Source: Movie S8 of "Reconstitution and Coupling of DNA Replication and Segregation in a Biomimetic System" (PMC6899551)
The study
The authors build cell-free DNA replication (bacteriophage T7 proteins) and DNA segregation (ParMRC system of plasmid R1) from purified parts, as modules for a minimal synthetic cell. ParM is an actin-like ATPase that polymerises with ATP; ParR is the adapter that binds the parC DNA site.

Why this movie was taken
Other experiments used artificial parC-coated beads. Here the DNA is nanoparticles, precipitates of DNA and magnesium pyrophosphate from prolonged replication of a parC plasmid. They are mixed on a slide with ParM (5 µM, 30 % Alexa488-labelled), ParR (250 nM, unlabelled) and ATP (10 mM); these conditions are given for the related experiments. There are no cells. Single panel, widefield fluorescence; only ParM is imaged (green), so the DNA has no colour of its own. 24 frames, 20 s apart, about 8 min; time since ATP addition is not stated. Scale bar 30 µm.

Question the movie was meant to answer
How is ParM arranged in the presence of DNA nanoparticles, and does the arrangement or position of the labelled material change over time?

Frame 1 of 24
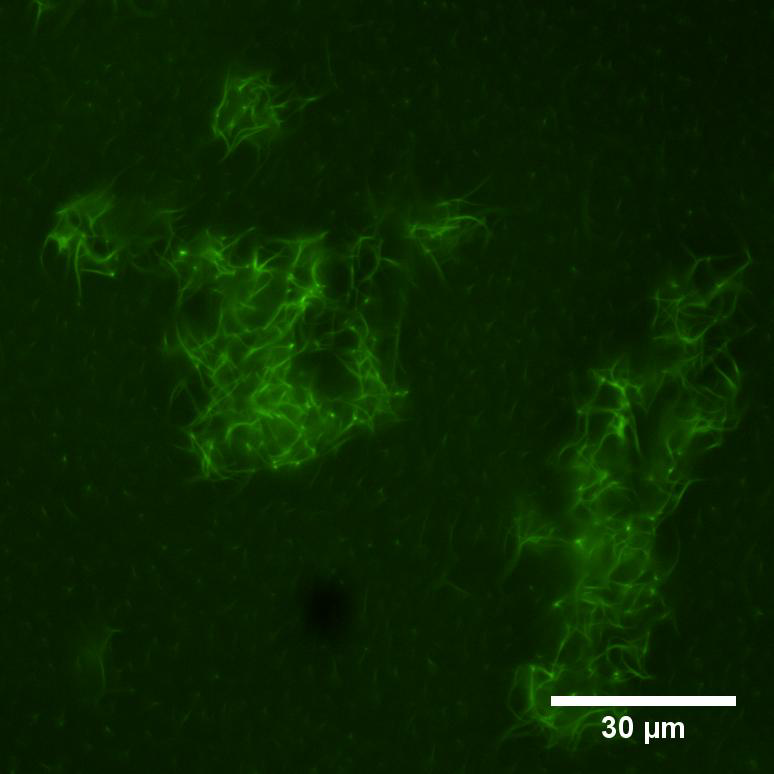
ParM, an actin-like ATPase, assembles with ATP into two-stranded filaments that are dynamically unstable: in other work, filaments lose their protective ATP-bound end and collapse unless ParR bound to parC captures that end. Captured filaments elongate by adding subunits at the ParR-parC complex, and antiparallel pairing of filaments lets them push two plasmids apart. Here the cargo is irregular DNA-magnesium pyrophosphate nanoparticles, probably displaying many parC sites each, so the experiment asks whether this replicated DNA can organise ParM and be moved by it.

ParM is already polymerised and strongly concentrated in space. Curved threads, several micrometres long and probably bundles of filaments, interweave into open meshworks: one nearly 40 µm across, one elongated to about 80 µm, and several smaller tufts. Between them, ParM forms only short, faint filaments, as expected if unprotected polymers stay short-lived. Bright foci sit at many thread ends and junctions, and free ends splay from the mesh edges. The simplest reading is that clustered nanoparticles nucleate or stabilise ParM through ParR and link the bundles together. Because the DNA is unlabelled, the foci could instead be bundle crossings or ParM aggregates, and a single frame cannot show whether the networks are growing, pushing or static.

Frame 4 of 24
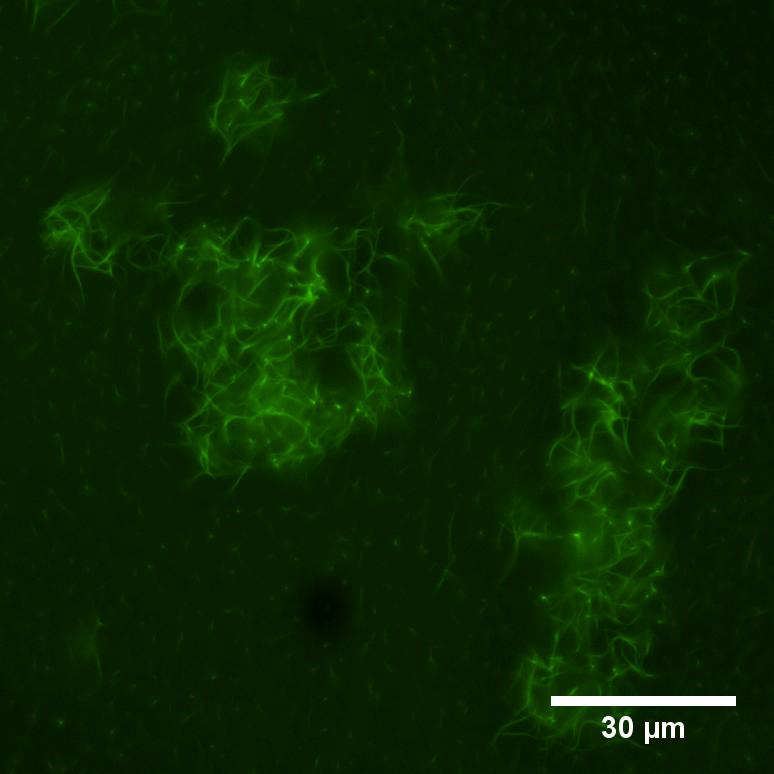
The ParM networks are spreading from within while staying connected. Over this minute opposite flanks of the square mesh move apart by about 1.5 µm (4%), and the elongated mesh widens at a similar rate, with a bright focus on its inner edge moving outward by about 2 µm. Both meshes and the tufts also share an upward drift of roughly 1 µm, probably gentle flow. Specks on the glass stay put, so the stage is not moving. The left tuft edges about 0.5 µm farther from the square mesh, but the upper tuft does not pull away, because the mesh's upper edge rises with it.

Most junctions remain recognisable while bundles bow and shift. Some threads now form wider arcs along the mesh edges, and a gap inside the square mesh has become more distinct. A uniform flow cannot carry opposite flanks apart, so the push probably comes from ParM adding subunits at ParR-parC-bound ends, with growing bundles buckling between nanoparticle anchors. Sliding between bundles could also do this. The surrounding filaments remain mostly short and faint, so sustained polymer is still concentrated in the networks. Whether the moving foci carry DNA is unproven.

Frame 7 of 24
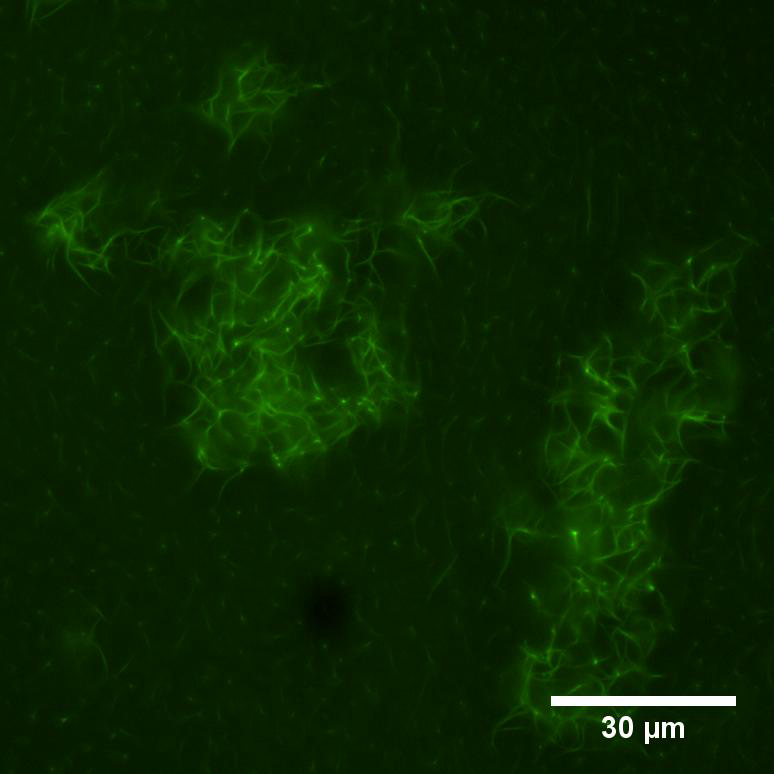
The networks keep spreading at the same slow pace on top of the shared upward drift, which again carries both meshes and the tufts roughly 1 µm. Within the square mesh, opposite flanks part by a further 2 µm (about 5%), its far edge advancing about 1 µm toward the elongated mesh. A focus on the elongated mesh's inner edge also moves outward by about 1 µm. The left tuft gains almost 1 µm on the mesh, while the upper tuft rises about 1.4 µm with the mesh's upper edge close behind it. The right tuft comes nearer to the mesh's upper right, so the tufts are not all being expelled. Short threads between the meshes hold nearly still, but they may be stuck to the glass and so say little about flow.

The square mesh's densest junction loosens into a more open splay. A curved thread extends between the left tuft and the mesh as they part, so bundles may bridge the separating material. Growth of ParR-parC-capped bundles probably supplies the spreading, with sliding still possible. An arc on the elongated mesh's outer edge fades, through either disassembly or loss of focus.

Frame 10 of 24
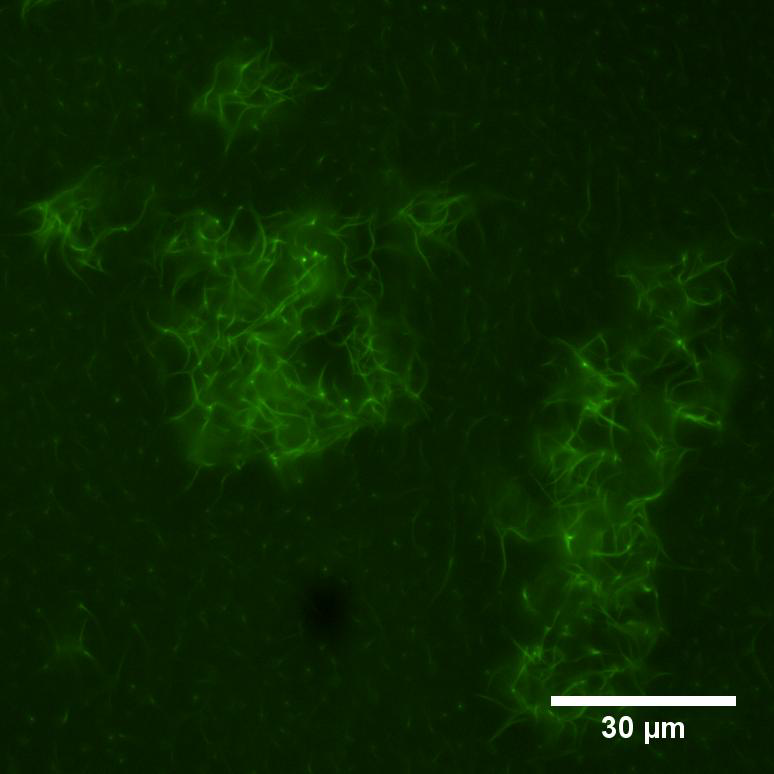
The square ParM network is still spreading, and its link to the left tuft is giving way. The thread that ran between them now swings its far end upward, away from the mesh, and the faint web of filaments beside it disappears. The tuft and the facing mesh edge both move 0.5–1 µm in nearly the same direction, so their spacing hardly changes: the link is lost by bridging polymer detaching, depolymerising or leaving focus, rather than by a pull that visibly widens the gap. Opposite flanks of the mesh part by another 1.5–2 µm, its left edge advancing about 1 µm while its right edge creeps the other way, as expected if the network grows from within. Inside it, a crowded junction draws out into a nearly straight bundle more than 10 µm long, consistent with filaments elongating or sliding into alignment.

The upward drift is weakening, and the elongated mesh, left tuft and other tufts shift sideways together by about 0.5–1 µm, the elongated mesh toward the square one. Its inner side moves farther than its outer side, so it widens as it goes. Slow flow therefore adds to ParM-driven spreading.

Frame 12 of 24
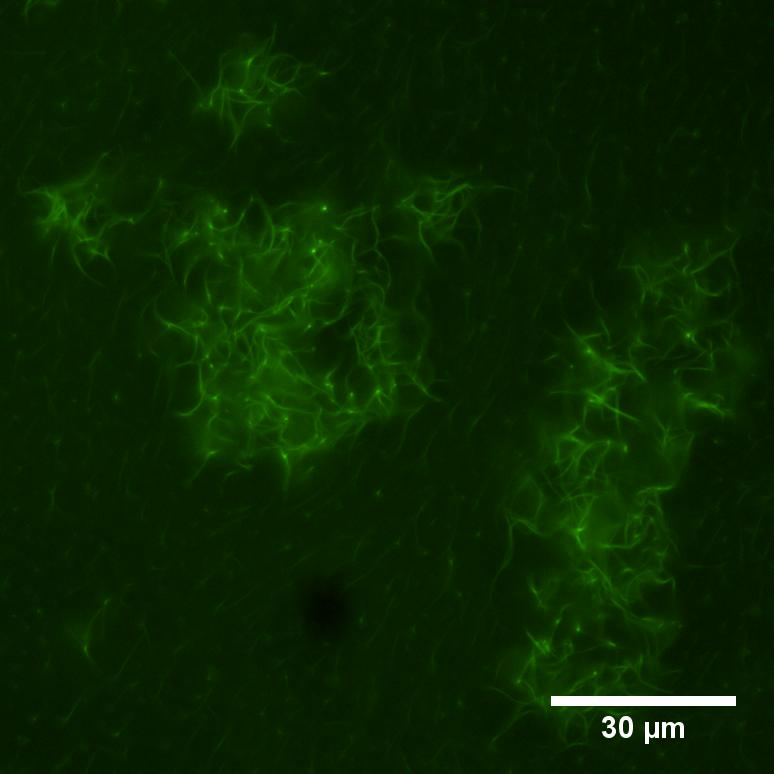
A surge of shared drift now carries nearly all the ParM networks the same way, probably flow. In 40 s both large meshes and the left tuft shift by roughly 1.5–2 µm, diagonally toward the upper side of the field and away from the left tuft's side, and the right and upper tufts follow less far. The elongated mesh thus reverses its earlier move toward the square mesh, while specks on the glass stay put. The short filaments between networks become faint streaks that tilt toward the direction of drift, probably through flow alignment or motion blur.

Spreading does not stop meanwhile: the square mesh lengthens from upper to lower edge by about 1 µm and the elongated mesh widens by about 3%, so drift is laid over expansion rather than replacing it. A free thread on the elongated mesh's inner side now trails behind its anchor and looks several micrometres longer, as drag would orient it; growth or a focus change could explain the added length. Lower in that mesh, threads join into a diagonal bundle over 10 µm long, while the square mesh's straight bundle bends and loses its upper stretch. Most junctions survive, so the links tolerate this strain, although ParR-parC capping remains inferred.

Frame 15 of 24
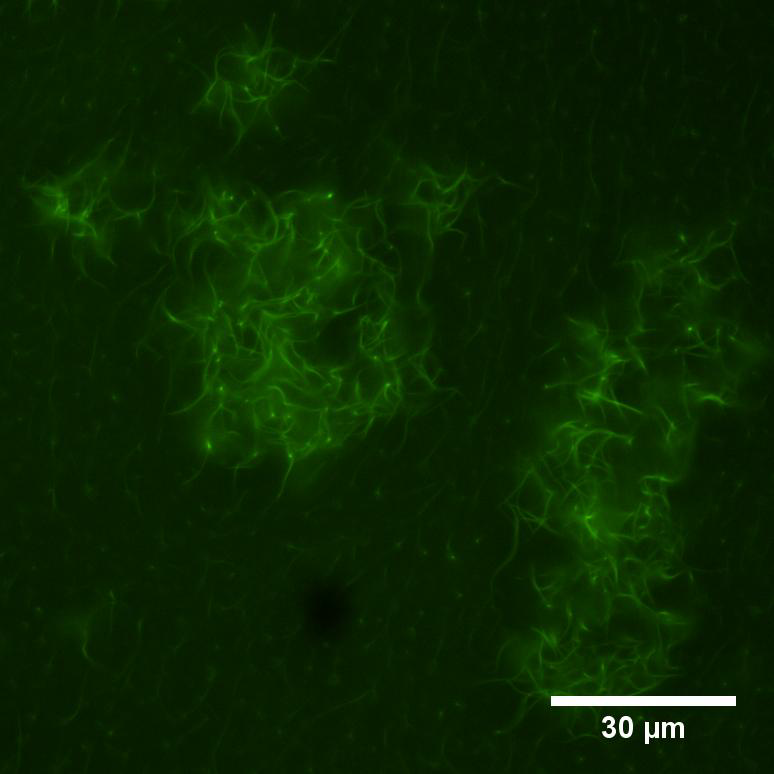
The shared drift of the ParM networks is slowing while they go on stretching. A focus on the square mesh's upper edge advances 1.3 µm in the first 20 s, then only about 0.7 and 0.3 µm, as if flow were subsiding. Over the same minute the mesh's lower edge hardly rises, so the distance from upper to lower edge grows by about 1.5 µm (4%). Uneven drag or surface sticking could do this, but so could bundles lengthening or sliding between anchors, and the rate matches that before the surge. The left tuft's free thread bends into a half-circle whose tip curls back from the mesh; the tuft itself keeps pace with the mesh, so the space between them does not clearly widen.

In the elongated mesh, the central focus moves about 2.5 µm and an upper one about 1.5 µm. The diagonal bundle is no longer continuous, so that alignment was transient or has left focus. Threads elsewhere re-bend while many junctions persist, which suggests flexible bundles on durable crosslinks, possibly ParR-bound DNA particles. Sustained ParM still sits in the networks, with no clear overall gain or loss.

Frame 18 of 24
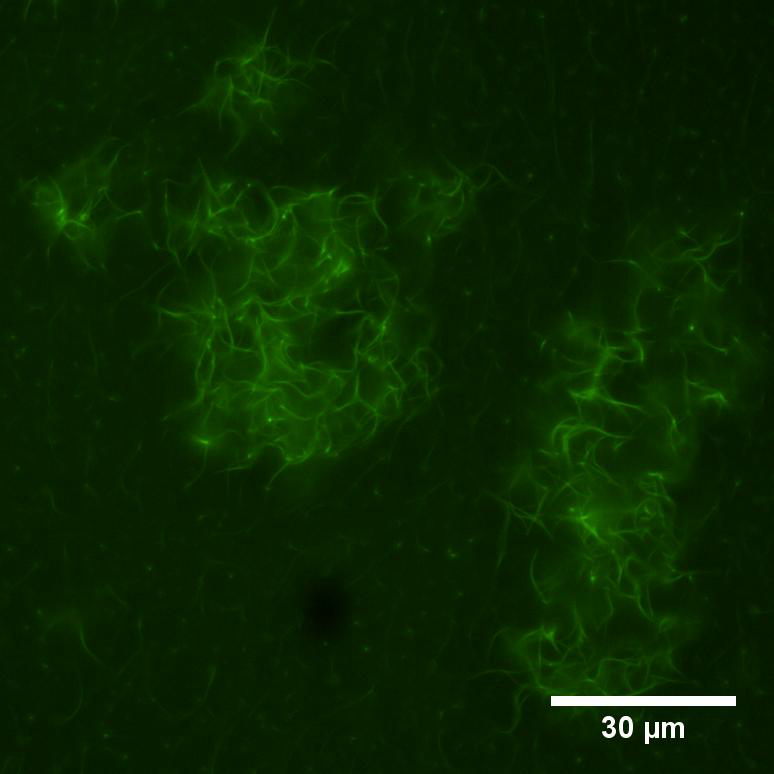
With the shared drift nearly spent, the spreading of the ParM networks shows most plainly. The square mesh's upper edge rises by about 0.7–1 µm while its lower edge moves about 0.5 µm the other way, adding about 1.7 µm between them. The elongated mesh widens by about 6% over the minute: its flank facing the square mesh advances about 1 µm, while its opposite flank and central focus barely shift and its far upper tip reaches about 1 µm farther out. Opposite motions with almost no net drift fit expansion from within better than flow, though relaxation of flow-strained bundles could contribute.

Inside the square mesh, bundles bend into arcs around open gaps, two threads bow apart into a loop on one side, and a three-way junction becomes clear. Growth between ParR-parC anchors could buckle filaments this way, and sliding remains possible. The left tuft's free thread loses its curled end, which has either depolymerised or left focus. The right tuft blurs, so some motion is probably out of plane.

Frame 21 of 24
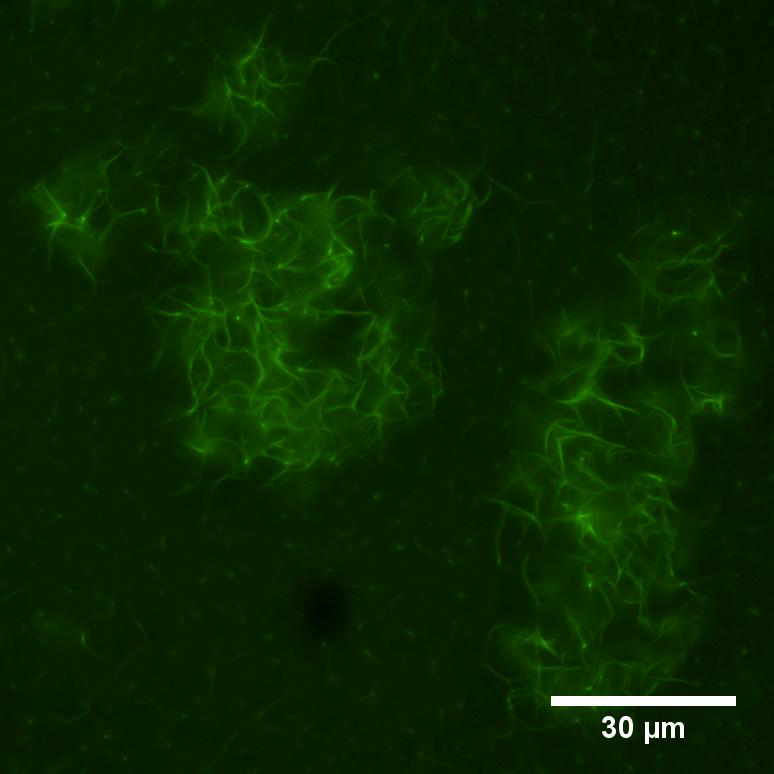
The ParM networks keep stretching and rearranging internally, with a small shared drift now running back toward the lower side of the field. The motion is graded: the focus on the square mesh's upper edge stays almost in place, while the mesh's lower edge moves down about 1 µm. The mesh also widens. A bundle bordering its central gap straightens, and its flanks separate by about 1 µm, as expected if bundles lengthen or slide between anchors. A crowded patch nearby opens into a loop, probably bundles buckling apart, although refocusing could help reveal it. The right tuft sharpens again, which supports out-of-plane motion.

In the elongated mesh the central focus shifts by less than 0.5 µm while lower foci move down about 1 µm and away from it. The upper part also settles down by about 0.5 µm, no more than the shared drift. The flank facing the square mesh advances nearly another 1 µm and the opposite flank does not follow, so widening, not lengthening, remains this mesh's main change. Networks persist without clear gain or loss of ParM; whether DNA anchors these junctions remains unseen.

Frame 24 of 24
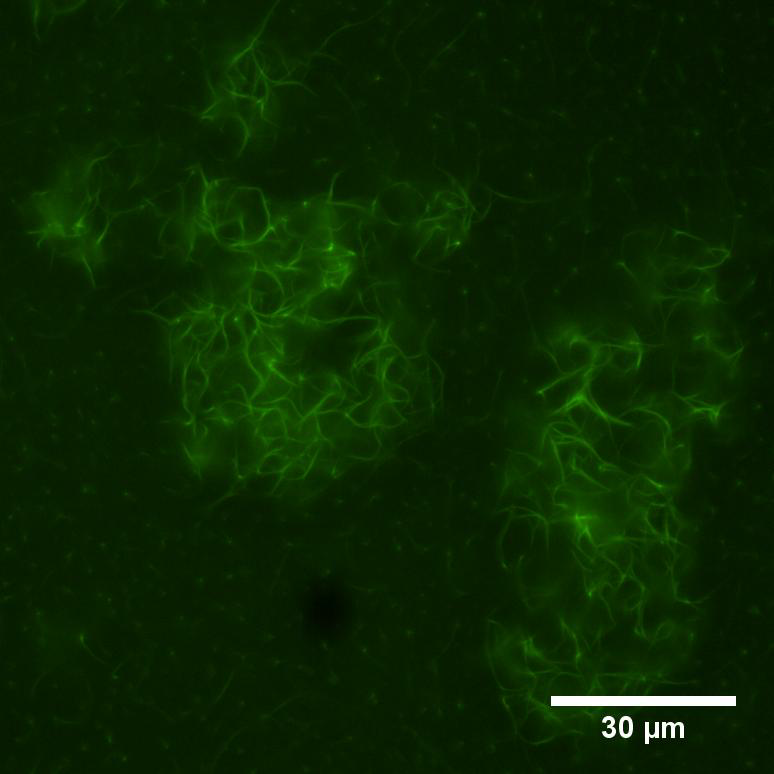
Both ParM networks stretch further, by about 1–1.5 µm over this minute, while the shared drift continues slowly toward the lower side of the field. The square mesh's lower edge moves down about 1.5 µm while its upper-right focus holds nearly still; in the elongated mesh, the central focus stays almost put while lower foci and threads move away from it. A uniform drift cannot move the parts so unequally, so growing or sliding bundles remain the likelier source, although uneven drag could contribute.

Bundles stay strongly curved. In the square mesh's upper left, a long-curved bundle closes further into an oval of about 6.5 by 9 µm, and a thin, almost circular loop about 7 µm across appears between the mesh and the right tuft. In the upper elongated mesh, a blurred straight bundle sharpens nearly in place and shows a bright tip, so it has mostly come into focus rather than newly grown. The left tuft's bright star blurs, probably leaving focus.

Overall, ParM remains concentrated in persistent, flexible networks that have spread steadily, the square mesh by about a fifth in each direction and the elongated mesh by about 30% across, without resolving into two separating poles. This is compatible with multivalent parC particles anchoring ParR-capped filaments, but unlabelled DNA leaves cargo movement unproven.

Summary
ParM polymerises with ATP into dynamically unstable filaments. In other work, filaments collapse once their ATP-bound cap is lost, ParR-parC binds one filament end, and antiparallel filaments push plasmids apart [PMC3794156]. Here ParM is already gathered at 0:00 into a square mesh, an elongated mesh and several tufts, with only short, faint filaments between them. Probably, DNA particles carrying many parC sites anchor and crosslink the bundles.

Two motions run together. The first is steady spreading: throughout the movie most parts of the meshes stretch by about 1% every 20 s. Tracked points on opposite flanks of the square mesh go from 36 to 43 µm apart, and its upper and lower edges from 32 to 40 µm. The elongated mesh widens by about 30% but lengthens by only about 8%. The second is a shared drift, probably flow: slowly upward from 0:00, a diagonal surge from 3:00 to about 4:20, nearly none from 5:00 to 6:00, then slowly back down. Spreading continues in all of these phases. The thread bridging the square mesh and left tuft gives way between 2:00 and 3:00, yet most of the material stays connected.

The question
Partly answered. ParM is arranged as persistent, irregular networks of curved bundles, not as one spindle between two poles (all frames). The arrangement changes: comparing frames 1 and 24, both meshes are wider and more open, with longer arcs. Positions change too, but much of that is drift. The upper tuft ends about 3 µm farther up the field, as does the square mesh's centre, and the mesh's upper edge gains about 3 µm on it. The left tuft moves 1–1.5 µm farther from the mesh by 2:00–3:00 and then loses part of that gain, and the right tuft ends closer to the mesh's upper right. So material separates within each mesh, while neighbouring networks do not travel apart. Flow alone does not easily explain flanks moving in opposite directions, least of all at 5:00–5:40 when net drift is near zero. Expansion by growing or sliding bundles is therefore likely. Another movie of this series (Movie S7) shows networks stretching by a similar amount, and the authors label these movies nanoparticle segregation. This movie cannot show that DNA moves, because the particles are unlabelled and no control without parC, ParR or ATP is shown.

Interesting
1. Bundles bow into arcs. One closes into an oval of about 6.5 by 9 µm, and a thin, nearly circular loop about 7 µm across appears beside the right tuft in frames 22–24. This could mean growth between fixed anchors exceeds the buckling load, but a near-perfect circle also suggests bundles that are intrinsically curved or have closed on themselves. Only moderately sure of buckling. Labelling DNA and photobleaching marks onto bundles would separate growth from sliding.

2. The meshes swell without breaking into many pieces, although the left tuft's bridge fails between frames 7 and 10. Multivalent particles may act as crosslinks that hold opposing pushes together, turning segregation into swelling. This is speculative. Varying parC sites per particle or particle size, or cutting the DNA with nuclease, would test it.

3. Bright foci in the networks fall to under half their starting number, while threads seem longer and the networks' summed signal rises only by 10–20% as they spread. Existing ParM may be redistributed from compact clusters into bundles, with little net assembly. Specks on the glass do not dim or disappear over the movie, which argues against bleaching or a general loss of focus, but the meshes themselves may have moved out of plane. Low to moderate confidence. Two-colour confocal stacks with a bleaching control would help.

